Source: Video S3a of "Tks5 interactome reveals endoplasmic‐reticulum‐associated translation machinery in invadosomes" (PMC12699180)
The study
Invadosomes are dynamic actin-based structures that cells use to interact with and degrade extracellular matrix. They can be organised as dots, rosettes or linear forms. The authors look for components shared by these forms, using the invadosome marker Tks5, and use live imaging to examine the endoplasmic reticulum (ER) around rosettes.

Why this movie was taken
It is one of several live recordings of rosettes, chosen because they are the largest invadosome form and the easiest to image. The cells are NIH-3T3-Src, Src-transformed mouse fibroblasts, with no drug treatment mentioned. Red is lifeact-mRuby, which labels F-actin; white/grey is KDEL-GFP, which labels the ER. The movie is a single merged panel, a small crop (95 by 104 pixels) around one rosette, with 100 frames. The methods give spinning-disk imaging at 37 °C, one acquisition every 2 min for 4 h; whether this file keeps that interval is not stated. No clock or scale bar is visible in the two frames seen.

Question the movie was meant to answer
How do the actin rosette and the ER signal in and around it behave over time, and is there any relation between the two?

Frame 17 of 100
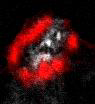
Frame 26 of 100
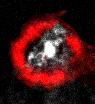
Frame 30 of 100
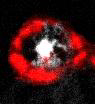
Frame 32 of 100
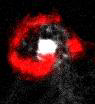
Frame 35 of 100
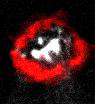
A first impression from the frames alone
Inward actin pulses may alternate with belt integrity: other sectors open or fragment near pulse peaks and reseal between them. The notes list ingrowth peaks near frames 17, 23, 33, 42, 51, 59, 67, 75, 82 and 92. In the sampled frames near most peaks, F-actin is breached or patchy elsewhere in the belt (17, 32, 60, 67, 74, 83, 91). In frames between peaks the belt is mostly more continuous (26, 37, 46, 54, 63, 80, 88, 94). The exceptions are frame 23, where the belt is almost closed at a peak, and frames 40 and 77, which have openings between peaks. If the pattern holds, the rosette may share a limited actin or Arp2/3 pool between sectors. Alternatively, a contraction that pulls the thick sector inward may also tear the weaker walls. Either would make the pulse a whole-rosette cycle and not a local event. The notes treat openings and ingrowths separately.

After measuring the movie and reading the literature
Actin ring swells one side, dims others
In one ring-shaped invasive actin structure, the side facing the cell body thickens inward about every eight frames, and at the same moments the rest of the ring becomes dimmer and thinner, although it only sometimes breaks open.

First, what is missing or went against the claim. No myosin or Arp2/3 test exists in these files, so the cause is untested. No independent cell shows the effect (0 of 1 measured, S3b). Only 1 of 5 other rosettes in the same cell repeats it clearly. True openings are not clearly tied to the pulses (r=0.25, p=0.077).

What is seen is still clear. The cell-body-facing sector thickens at 10 times, frames 17, 23, 33, 42, 51, 59, 67, 74, 82 and 91, with a period near 8.3 frames. Each pulse builds over several frames and collapses in one or two. As it grows, the rest of the belt loses brightness at the same moment: r=-0.56, p=0.003 after correcting for lag, or 0.055 on frames 17-92 alone. Both halves of the record give -0.59. The left wall, which adjoins the thick sector, dims most (-0.50), the far wall less (-0.24).

The claimed openings are weaker. Patchiness exceeds the next trough in 7 of 9 cycles, but follows the pulses only from frame 45 on (0.49, against 0.05 before). "Dims and thins" holds; "opens and reseals each cycle" does not.

Artefacts do not explain it. Lifeact elsewhere in the cell and ER sharpness ignore the pulse. Re-centring, ER masking and a rigid drifting ring leave the dimming unexplained. Local defocus should widen and soften the walls; instead they narrow and sharpen.

S3a is a crop of Video S1. There, neighbour r3 shows the same anti-phase (-0.53, p<0.0005; halves -0.64 and -0.24), while r2, r4, r5 and r6 do not clearly. In frames 101-241 the original rosette gives only -0.22, with pulses half as strong. Apparent opposite signs in r2 and r5 were segmentation drop-outs. This is a state of some rosettes in one cell.

The mechanism is inferred. The thick sector's outer edge also moves inward by about 4 px, favouring one-sided contraction or remodelling, as in concave Src rosettes with polarised myosin II (PMC5765046). Total lifeact does not rise with pulses, which suits a shared pool, but saturated values prevent a mass balance.

The source paper shows only whole-rosette intensities (Fig. 5; Fig. 6). Oscillating podosomes coupled by actin diffusion are known in immune-cell clusters, with rosettes left for later work (PMC10202956). What remains new is the reversible, anti-phase pulse within a rosette. Unsaturated z-stacks from more cells, with brief myosin II or Arp2/3 inhibition, would decide the cause.

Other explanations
(1) Focus, lamp or whole-cell change: unlikely (5%). Lifeact in the rest of the S1 field (r=-0.03) and ER sharpness (r=0.06) do not follow the pulse. Local defocus or tilt is also disfavoured (8%): simulated radial blur widens the walls and softens their edges, whereas at pulses they narrow (r=-0.36, p=0.004) and sharpen (r=0.28, p=0.03). Only one plane is shown, so vertical movement is not fully excluded.
(2) Translation or moving centre: unlikely (5%). Re-centring each frame gives -0.58; a rigid ring moved by the measured drift gives sd 17 vs 528 for thick mass and 1.6 vs 12.0 for other-wall brightness. Drift alone can however correlate ray sums (r=-0.61), so brightness is the measure to trust.
(3) White ER overlay or R-G subtraction: unlikely (5%). Red with ER masked gives -0.46, p=0.006.
(4) Display saturation (3.2% of red pixels): should blunt peaks, not create anti-phase (inference).
(5) Sideways sliding of left-wall actin into the thick sector: plausible (30%, may overlap with the main explanations), because the adjoining left wall dims most (-0.50) and the far wall least (-0.24).
(6) Chance: unlikely for dimming (p=0.003 lag-corrected, 0.055 on frames 17-92 alone); not excluded for true breaches (p=0.077).

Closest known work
Nearest: PMC5765046 (passages opened): Src-fibroblast rosettes become concave and divide, attributed to polarised myosin II contractility. Same structure and one-sided deformation; left as new is a repeated, reversible pulse with dimming of the other walls and no fission in 100 frames. PMC10202956 (passages opened): individual dendritic-cell and macrophage podosomes oscillate over several minutes, coupled by actin diffusion and myosin; same kind of oscillation and actin sharing, but in clusters, with distant podosomes uncorrelated and rosettes left for future work. PMC4382279 (passages opened): Src-MEF rings expand by outer assembly and inner disassembly, slide, and fragment on spectrin loss; no anti-phase in the passages read. PMC5481797 (passages opened): circular dorsal ruffles as mass-conserving actin fronts, with oscillating pinned ruffles; a different structure. PMC5773524 (passages opened): invadosome motility in NIH-Src; no pulses in the passages read. PMC5802837 (not opened, abstract): podosome oscillation and LSP1 in macrophages.

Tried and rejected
Against the reading: true breaches are not clearly tied to pulses (r=0.25, p=0.077) and patchiness is unrelated in frames 17-44 (r=0.05); lag-corrected p on frames 17-92 is 0.055 for brightness and 0.435 for patchiness; 4 of 5 other rosettes in S1 do not show it clearly, and r3 weakens in its second half; S3b gives +0.03; the other sectors lose only half of the gain. Corrected: an earlier pass gave opposite signs for r2 (+0.37) and r5 (+0.27); without the component mask they are -0.07 and -0.32, so those signs were segmentation drop-outs.
Rejected rivals: whole-field focus or lamp change, rigid translation and ER overlay, local blur.
Not run or not possible: S2 was searched for rosettes; only one track lasts more than 20 frames (38 frames), judged too short for this test. S4 (CHX-treated) was only viewed. Myosin II or Arp2/3 inhibition and z-stacks do not exist in these files. A lead or lag to separate contraction from competition was sought; the dimming correlation peaks at lag 0.

